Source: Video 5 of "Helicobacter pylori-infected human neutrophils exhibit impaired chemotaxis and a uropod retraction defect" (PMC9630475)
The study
The authors isolate neutrophils from the blood of healthy adults, infect some with H. pylori, and compare how infected, uninfected and drug-treated cells move in gradients of chemoattractants.

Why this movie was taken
It is one of the drug-treatment movies. It shows uninfected neutrophils, assayed at 4 hours, treated with Blebbistatin (25 µM, added at time zero), an inhibitor of non-muscle myosin IIA. Single-panel live imaging without fluorescent markers in an EZ-TAXIScan migration chamber: cells are loaded at the top and the attractant fMLF (1 µM, 1 µL) is injected at the bottom, so the gradient rises downwards. The methods give 3 images per channel per minute for 60 min, so about 20 s per frame over 181 frames. No clock or scale bar is printed, and the dark shapes at the top and bottom are not labelled. The movie was identified from its file number; nothing in the frames names the treatment.

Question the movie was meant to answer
How do neutrophils treated with Blebbistatin move, and what shapes do they take, in an fMLF gradient?

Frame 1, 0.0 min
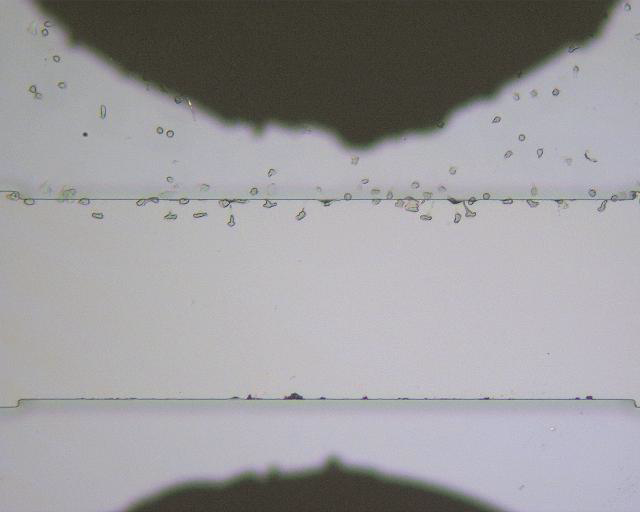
Human neutrophils are waiting at the edge of a shallow channel, across which fMLF, a mimic of bacterial formyl peptides, should rise toward the far side. In other work, the receptor FPR1 senses this peptide through Gi, and PI3K and Rac drive branched actin into a leading pseudopod on the side facing the source. RhoA and ROCK meanwhile activate myosin IIA at the rear, where contraction retracts the uropod, squeezes the nucleus forward and suppresses competing fronts. Blebbistatin blocks the myosin motor but leaves actin assembly largely intact, so the movie asks whether cells can still steer, and whether they can still let go behind.

Most cells in the loading area are still round, as resting neutrophils are, while those lined up along the edge and about a dozen just inside the channel are already elongated or irregular. These cells have probably begun to polarise, although squeezing into the narrow gap could also deform them. One has a broad end inside the channel and a thin stalk reaching back to the edge, which could be a rear failing to retract; a single frame cannot show that. The rest of the channel is nearly free of cells, so migration has barely begun.

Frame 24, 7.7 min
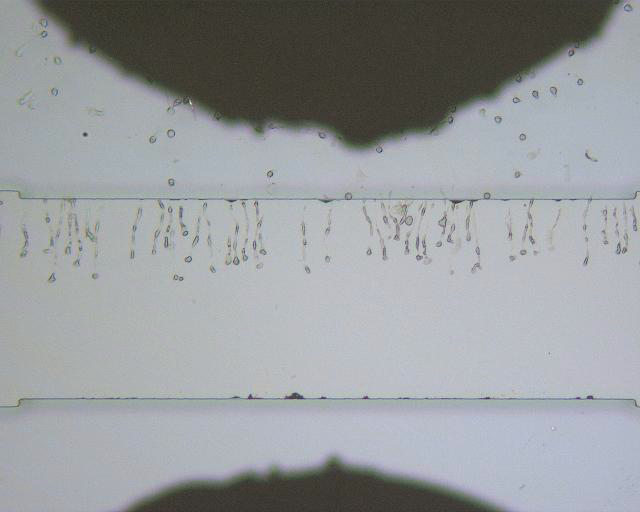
The neutrophils are steering up the fMLF gradient, but their rears are not keeping up with their fronts. For the first minute or so the cells near the edge are irregular and point in various directions. By 2.7 min most have turned toward the source, and from 4 min their fronts advance in near-parallel paths, the foremost now about two-fifths of the way across. Gradient sensing and actin-driven protrusion therefore still work under Blebbistatin.

Behind many fronts a thin tail stretches back toward the edge and lengthens as the front moves, so the early stalked cell was probably an example of failed retraction. This fits myosin IIA being unable to contract the uropod and break its adhesions. In the untreated companion movie the neutrophils are still compact at this time and almost none trails a long tail, although their foremost cells are only slightly further on, at about half-way. In other work, neutrophils lacking filamin A, which activate myosin poorly, also polarise and climb but cannot retract the uropod (PMC3808352). Many cells look beaded, with a swelling behind the tip that is probably the lagging nucleus and cell body. A few rounded tips look separate; they could be torn-off fragments or fronts joined by strands too thin to see.

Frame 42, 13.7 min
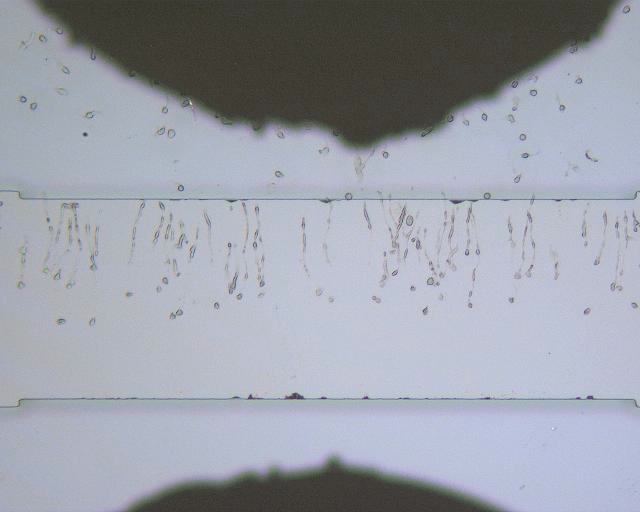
The fastest fronts keep climbing the gradient at a fairly steady pace and are now about three-fifths of the way across, while much of the material behind them stays put. In the isolated pair near mid-channel, the spindle-shaped swellings near the edge scarcely move as the two rounded fronts travel on, leaving a visible gap ahead of faint strands. Many leaders now have such gaps, which strengthens the torn-off reading, though connections too thin to see remain possible.

Protrusion seems to go on without rear contraction, so an adherent tail is probably stretched until it thins or snaps. If the stationary swellings hold the nuclei, the travelling fronts would be nucleus-free pieces; such neutrophil fragments can chemotax in other work. Without a nuclear dye, the fronts could instead be cell bodies that shed their rears, so I would now hold more loosely the earlier guess that the swelling behind each tip is a lagging nucleus. Either way, the moving fronts still steer.

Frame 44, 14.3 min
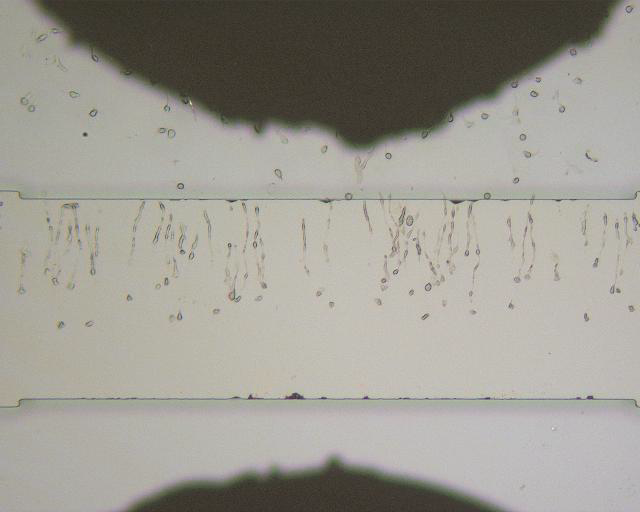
Actin-driven protrusion continues at the fronts while the rear pieces stay anchored, so the cells keep being drawn apart. In one strand within the group nearest the middle of the channel's far half, the rounded front advances by about its own width in 40 s. The bead just behind it does not move, so the gap between them widens by more than half, with only a faint dot left in it. This is a clear case of a front pulling away from an adherent remnant, as expected if the rear lacks myosin IIA contraction, although a thread too fine to see could still join them.

Speeds differ between cells. Several leaders cover about the same distance, the two furthest forward move less than half of it, and some tips with long tails stall, perhaps held by their tethers. Free leaders switch between round and elongated within 20–40 s, so their actin is still remodelling even without a visible tail.

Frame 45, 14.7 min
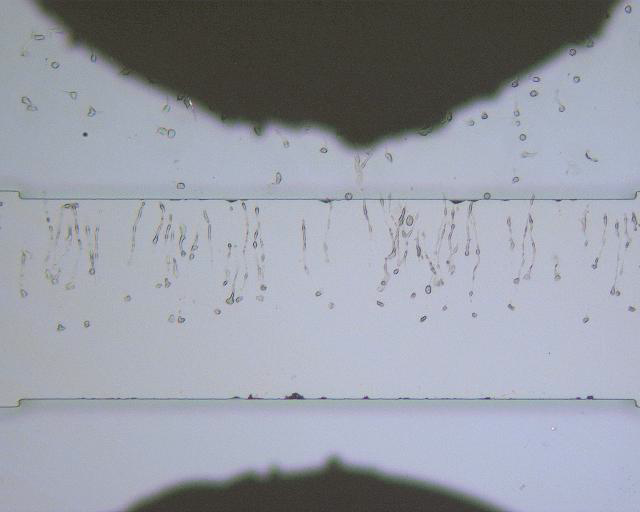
The fronts keep inching up the gradient while the material behind them stays anchored, with no new event in these 20 s. In the strand followed before, the bead and faint dot hold their places and the front moves ahead by roughly a third of its width, so the gap widens again. That steady growth supports separation from an adherent remnant, although a very fine thread could still be there.

Progress remains uneven. Several tips that still trail long tails scarcely move, which fits tethering by rears that cannot contract under Blebbistatin. But tethering cannot be the only limit, because some fronts with no visible tail also hardly advance, including one of the two furthest forward, while others gain about half their width. Probably protrusion itself comes in bursts. A few free fronts change outline or long axis, so their actin is probably still reorganising without a lasting elongated shape.

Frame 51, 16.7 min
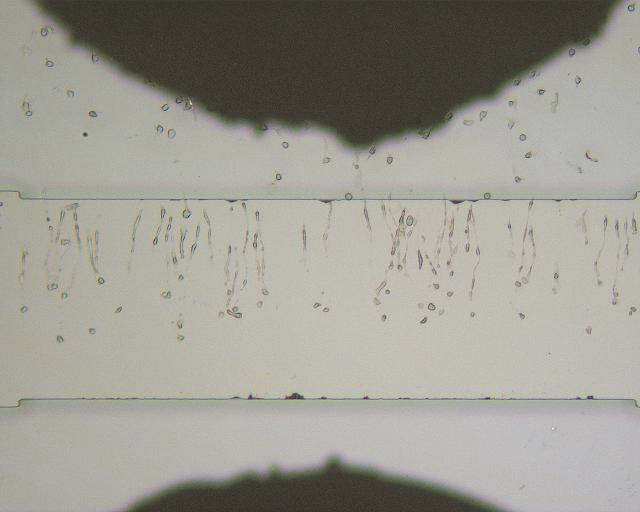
The neutrophils keep climbing the gradient, but unevenly: the foremost fronts are now about seven-tenths of the way across. Two that were side by side are now in single file because one has outrun the other. Other fronts with no visible tail, including one just ahead of a long strand, gain almost nothing in two minutes, so losing the rear does not guarantee speed. One free front stretches crosswise into a crescent, shifts sideways and toward the source, then becomes compact again. Its actin still builds new protrusions, but they probably compete more freely when myosin IIA cannot restrain the sides.

More tips are coming loose, with one rounded body now beyond the end of the tail it sat on, while older strands stay anchored.

A cell also crosses from the loading area into the channel at about 15.7 min, so recruitment continues. Its body is still round, but by 16.7 min a thin strand already links it to the entrance, so a tail can begin as soon as the cell crosses and its rear stays behind.

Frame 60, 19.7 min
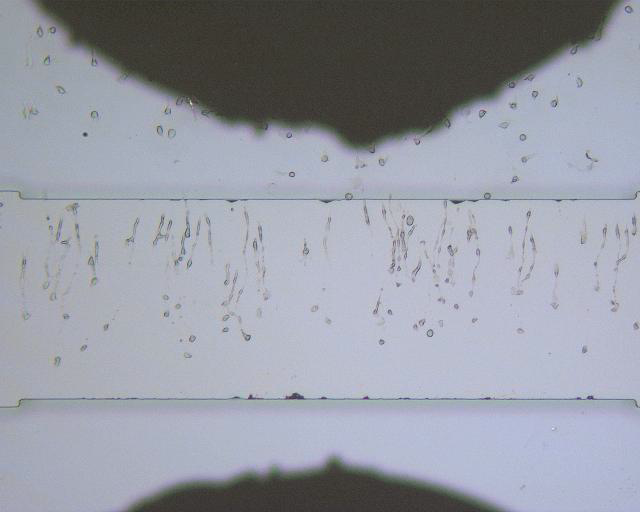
The fronts are still climbing the fMLF gradient, with the foremost now about four-fifths of the way across, and one isolated neutrophil shows the stretching as it happens. Its dense body scarcely moves while its front advances, so the distance between them more than doubles from 16.7 min and a thin thread spans it. Here, the front is clearly pulling on an anchored body rather than shedding a finished tail. The body may hold the nucleus, but nothing here marks it.

The round cell that had just entered has become a spindle, still on a thin strand from the edge, as expected if its rear stays attached while its front moves inward.

Not all rear material stays fixed, as earlier notes implied: a dark crescent within a dense group creeps forward, and some spindles give way to rounded bodies nearer the source. These could be bodies slowly freeing themselves despite blocked myosin IIA, or later cells following the same path.

Speed still varies: one large, round, tailless cell has overtaken a slower neighbour. It may be an intact cell rather than a fragment.

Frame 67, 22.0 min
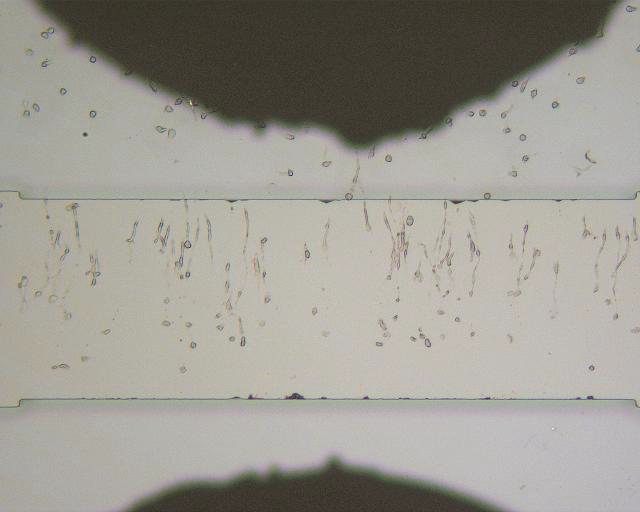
The neutrophils are still climbing the fMLF gradient, but in bursts. One leader hardly moves for 40 s, then advances about three of its own widths by 22.0 min, drawing level with the other foremost front, now just over four-fifths across. That front has been one compact body since before 14 min; it gains little while, from about 21.7 min, it spreads crosswise into a thin arc with a small bead at one end. Actin growth is probably divided between two sides when myosin IIA cannot suppress competing fronts. The tip of one anchored strand resolves into two bodies that drift apart, either a front dividing or two cells that were touching.

Some rear bodies do advance: one spindle becomes a rounder body nearer its front, which has stalled. Retraction may thus be slowed rather than abolished, with pull from the front or residual contractility moving the body.

In the loading area, a neutrophil now stretches as a long thread toward the channel entrance, so long tails do not require confinement.

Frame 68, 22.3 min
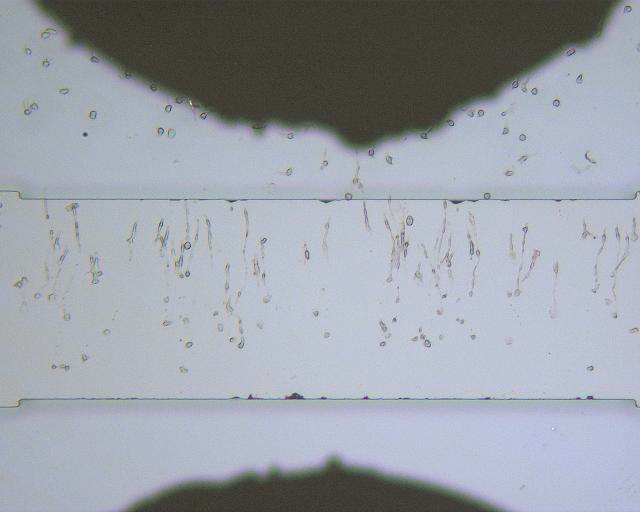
Over these 20 s the neutrophils reorganise their fronts more than they climb, and the foremost barely gain ground. Sideways spreading now seems to end in separation. The leader that had spread crosswise resolves into rounded bodies lying abreast, and because it had been a single compact body for at least seven minutes, this is more likely a real division than two touching cells moving apart. The crosswise tip of one long strand also becomes two, one still on the strand and the other beside it; there, touching cells remain possible. A free front farther back shows a second small bead next to it. Without myosin IIA tension to pull a broad edge together, competing lobes probably draw apart until only a thin bridge, or nothing, joins them.

The isolated stretched neutrophil keeps its body anchored while its front widens into a faint, probably thin sheet, so actin still spreads the front even when the tether holds. Along the long thread in the loading area, material gathers into a compact body near the entrance, but the thread behind it persists, so its rear has not let go.

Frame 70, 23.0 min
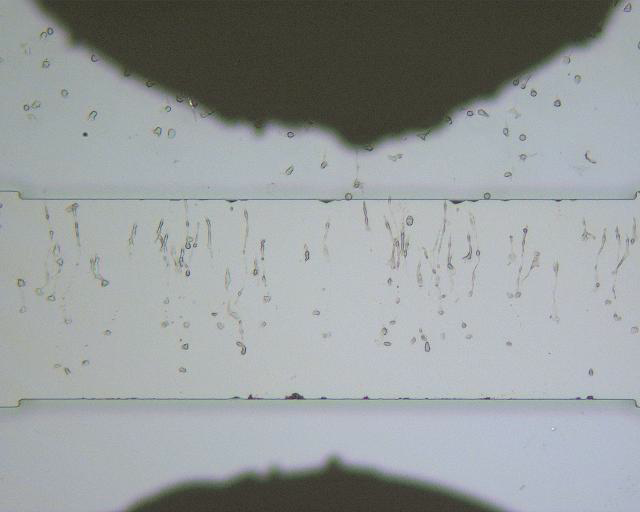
The neutrophils make slow progress up the gradient while many rework their outlines, as expected if actin protrusion continues without firm myosin IIA control of cell shape. The rounded bodies left abreast by the crosswise leader now part company: one elongates and edges toward the source, while a paler one barely moves. That strengthens the reading that one body has divided, although a fine bridge could still join the pieces.

Sideways spreading need not end in splitting. In one tethered neutrophil the pale, broad front gathers into a compact tip slightly farther on while its body holds still, so a wide front can still be drawn together. In the isolated stretched neutrophil this is brief: its faint sheet is compact at 22.7 min and two-lobed again by 23.0 min. Other rear spindles become rounder bodies a little nearer the source, supporting slowed retraction.

Outside the channel, a round neutrophil flattens into a pale, irregular shape, so spreading starts before confinement. The long-threaded cell there keeps its compact body near the entrance on a persistent thread.

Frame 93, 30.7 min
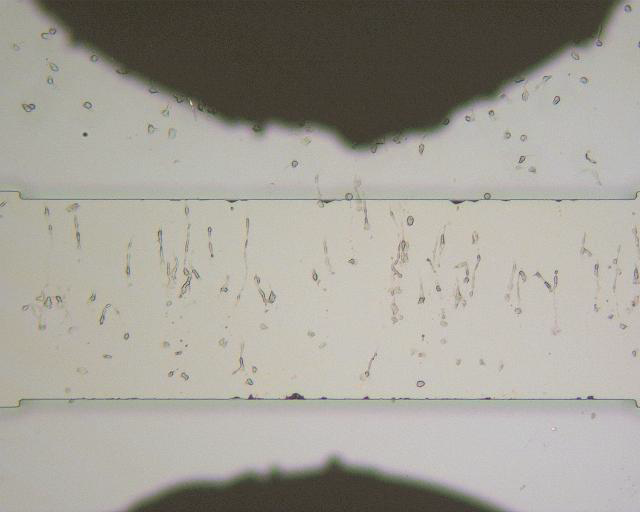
The neutrophils have now carried gradient climbing through to the end: the foremost one crosses the channel's far border between 27.3 and 28 min and sits just beyond it by 29.3 min, then barely advances. Its slowdown may reflect leaving confinement and a flatter or saturating fMLF gradient. Both pieces of the leader that had divided keep climbing too, and one crosses the border at about 30 min, so a divided body can still steer. The large, tailless cell closes in on the border. Net migration therefore survives Blebbistatin, but more slowly: in the untreated companion movie, compact cells reach this border by about 17 min.

Tethers still hold some cells back, though not rigidly. The isolated stretched neutrophil's front gains a little until about 26.7 min, then stalls, pale and spread, while its body slides about its own length forward. An irregular neighbour extends obliquely toward that body, poorly aligned with the gradient, perhaps drawn by contact or a local signal.

Meanwhile, several rear spindles have been replaced by rounded bodies farther along, again favouring slow retraction. The long-threaded cell in the loading area has at last pushed a pale front over the entrance, with its thread still behind. In the far half, a stretched form with a new tail appears where bodies had looked separate, so some tailless bodies may be whole cells, or were joined all along.

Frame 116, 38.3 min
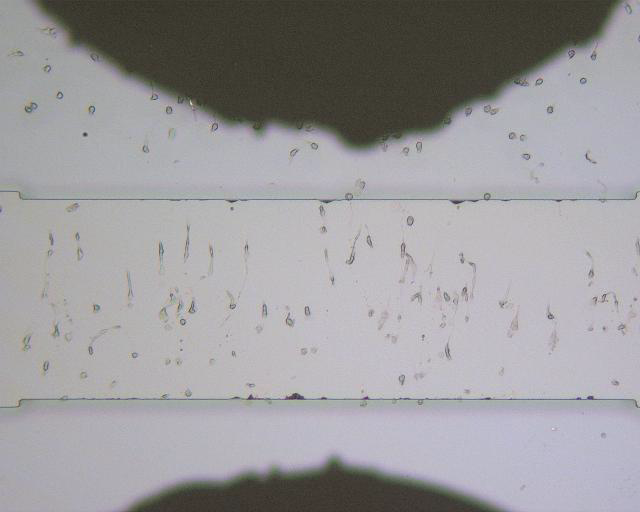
Many rear bodies are now creeping toward the source, so uropod release under Blebbistatin looks delayed rather than absent. Several spindles nearest the entrance have moved about a body length or more. The isolated stretched neutrophil gives the clearest case: its front gains little, while its own body, now pale, advances along the thread, closes more than half the gap by 37.7 min and has nearly merged with the front by 38.3 min. The oblique neighbour met that body at about 33 min and ran alongside it; followed through the contact, the neighbour is most simply the dark body left behind, though a swap cannot be excluded. Release may come from adhesion turnover, pull from the front or residual contractility.

Nearer the middle, a dark cell leaves its group and climbs steadily, drawing out a thin thread by 37 min. By contrast, one stretched form in the far half shortens from about 32 min, gathers at the far border by 34 min and then passes it, so long tails can be reversible.

The large tailless cell crosses that border by 34 min, then stalls just beyond it. The earliest leader, after its pause, moves on by about another tenth of the channel's width by 38.3 min, so cells beyond the border can still move. The loading-area cell with the long thread is fully inside by about 32 min. Near the entrance, newer cells elongate inward while a few round ones stay put.

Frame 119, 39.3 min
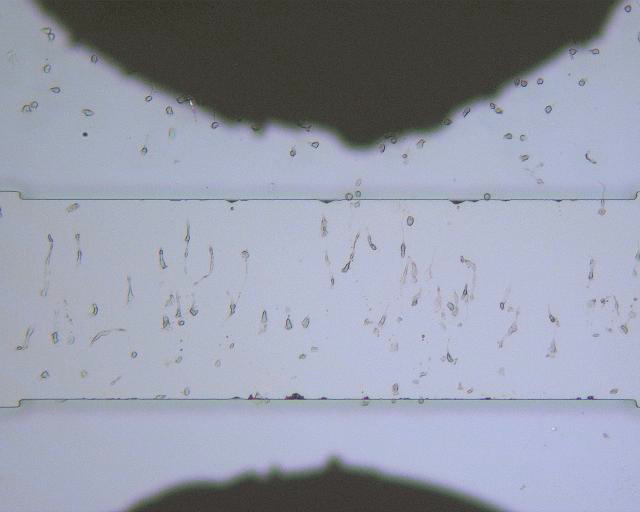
Recruitment under Blebbistatin is still going on, and entering neutrophils are drawn out as they cross into the channel. A second long-threaded cell, near one side of the entrance, now has a rounded front inside, moving away from a thread that still reaches back over the border. Near mid-entrance, two touching bodies become a row of three, the foremost just inside. That fits actin pushing the front ahead of a rear that cannot contract, although cells in contact separating could look the same. Round neighbours on the border stay put, so readiness to protrude differs between cells.

Rear release also continues. In one beaded pair just inside, the rear body closes most of the gap to a nearly stationary front body. A nearby spindle rounds up slightly farther on, with its strand still ahead. Both support slow retraction, if each pair is one cell. Farther in, a pale front lengthens obliquely while a compact, tailless cell moves steadily toward the far border, so guidance persists, with steering looser in some cells.

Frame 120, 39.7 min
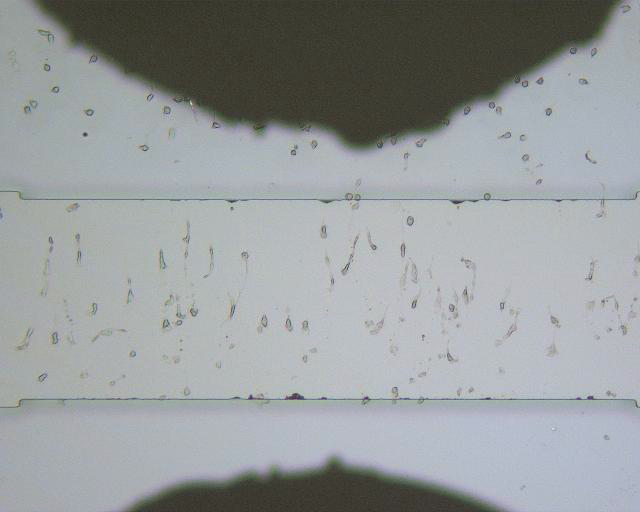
Rear retraction under Blebbistatin continues slowly, and the clearest step is in the beaded pair just inside the entrance. Its rear body now lies against the almost stationary front, with only a short strand behind. That makes a single stretched neutrophil gathering itself together more likely, although a second cell catching up could look the same. Residual contractility, elastic recoil or adhesion turnover could each bring the rear in, and the movie cannot separate them.

Stretching also starts again elsewhere. In the loading area, a round body holds its place while the pale material on its source-facing side reaches roughly another body width toward the entrance, probably a new actin-driven front, which again shows that confinement is not needed.

At the entrance, the row of three inches inward, but its foremost body barely separates further. Most strands deeper in the channel scarcely move, while a compact, tailless cell keeps edging toward the far border.

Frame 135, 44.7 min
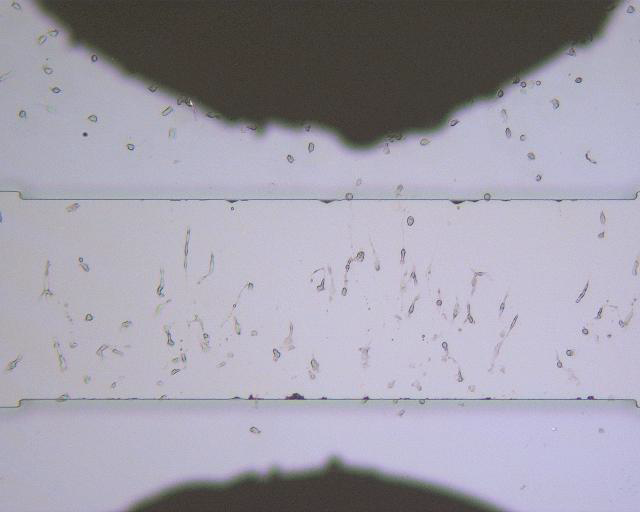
Rear release under Blebbistatin now completes in several neutrophils. The second long-threaded cell, at the side of the entrance, brings its rear inside: by about 43.7 min its thread no longer crosses the border, and by 44.7 min the rear is closing on the front, although two bodies remain one behind the other. Slow retraction therefore frees even a long tail. In the entrance row, a round body leaves the border as the foremost body enlarges and moves about a quarter of the way across, favouring one cell whose body followed its front.

The isolated stretched neutrophil has become one pale, spread cell with only a thin tail by about 39 min, so its body did rejoin its front. Near 43 min it resolves into a compact dark body with a thin tail and a paler, forked piece beside it: either it divides or a second cell was underneath. The dark neighbour rounds up and catches up behind them.

Stretching persists elsewhere: one far-half cell lengthens quickly within a minute, then creeps while its rear holds.

Another cell passes well beyond the far border, mostly after 42 min, as the earliest leader had done, so stalling there is not inevitable, though passive drift could contribute.

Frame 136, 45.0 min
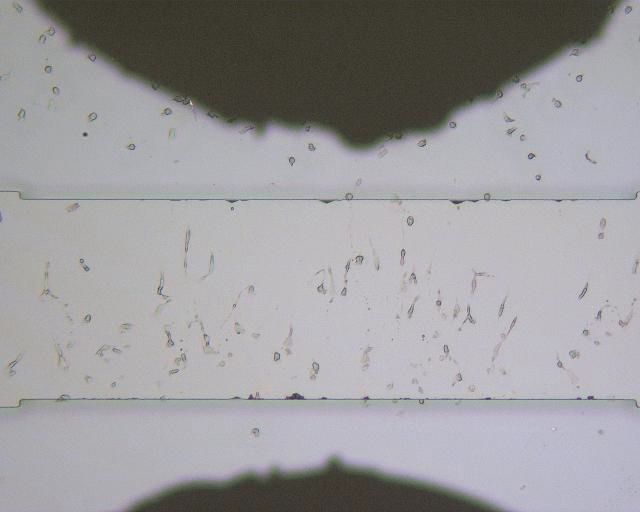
Over these 20 s the neutrophils mostly rework their fronts, with little net climbing, and one more cell begins to enter the channel. At the mid-entrance, an irregular body that lay just outside the border turns paler and now straddles it, with faint material reaching inward. It has probably flattened as its actin-driven front pushed in. The body already inside ahead of it holds its place, and so do the round cells on the border to either side.

Deeper in, several tethered cells carry forked or bent fronts. One in the middle of the channel now ends in two clear prongs, another near its rear spindle bends at the tip, and a third puts out a short sideways foot. Their rears scarcely move. Competing protrusions are expected when myosin IIA cannot restrain the sides, though overlapping cells could mimic a fork.

In the loading area, one elongated cell rounds up while others become irregular, so shape changes there are reversible and need not lead to entry.

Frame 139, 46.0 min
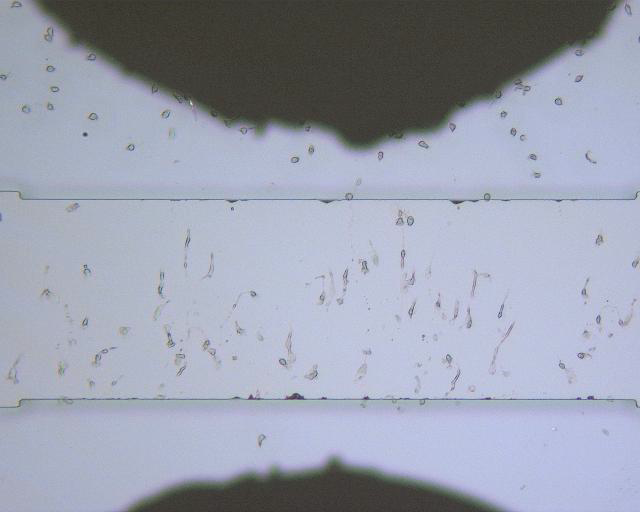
Neutrophils under Blebbistatin can still enter the channel quickly and bring the rear along. The mid-entrance cell that straddled the border is inside by 45.3 min as a pale, crosswise arch. By 45.7 min it has gathered into a compact body with a short trailing piece, and by 46.0 min it lies beside the round cell ahead, with no visible thread across the border. Its rear was probably never firmly anchored, so slow release depends on adhesion as well as lost myosin IIA force.

Competing fronts also resolve: the two-pronged cell in mid-channel now has one prong, and a bent neighbour has straightened, although the hooked strand persists. Near the entrance at one side, two bodies in line merge into one slightly farther on, consistent with a rear catching up.

In the loading area, two cells flatten and round up again within 20–60 s. The cell beyond the far border flattens, briefly looks two-part, then elongates slightly farther on. That active reshaping makes pure drift less likely as the explanation for its travel.

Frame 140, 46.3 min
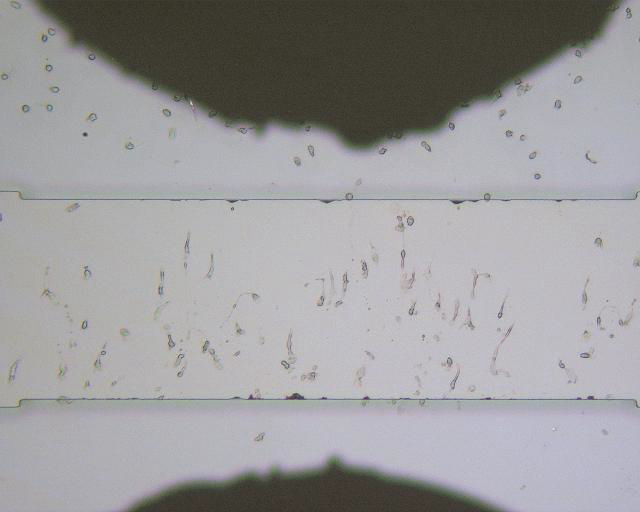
The neutrophils rework their shape more than they climb over these 20 s, as expected if actin keeps testing new fronts while blocked myosin IIA gives little control over the sides. The newly entered mid-entrance cell, compact at 46.0 min, spreads a broad, pale lobe toward the source while a small darker part stays behind. Its gathering was therefore a pause between protrusions, and its rear may not be as free as I suggested. The round cell beside it holds its place.

Deeper in, the tip of one long far-half strand bends into a sideways foot, and the compact tip of the hooked strand flattens and curves toward the source. Conversely, a cell in the far half loses its oblique side arm and becomes more compact, so competing extensions can still be withdrawn under Blebbistatin. The cell beyond the far border turns oblique without advancing, so its progress is intermittent. The overall brightness shifts, so I rely on outlines rather than paleness alone.

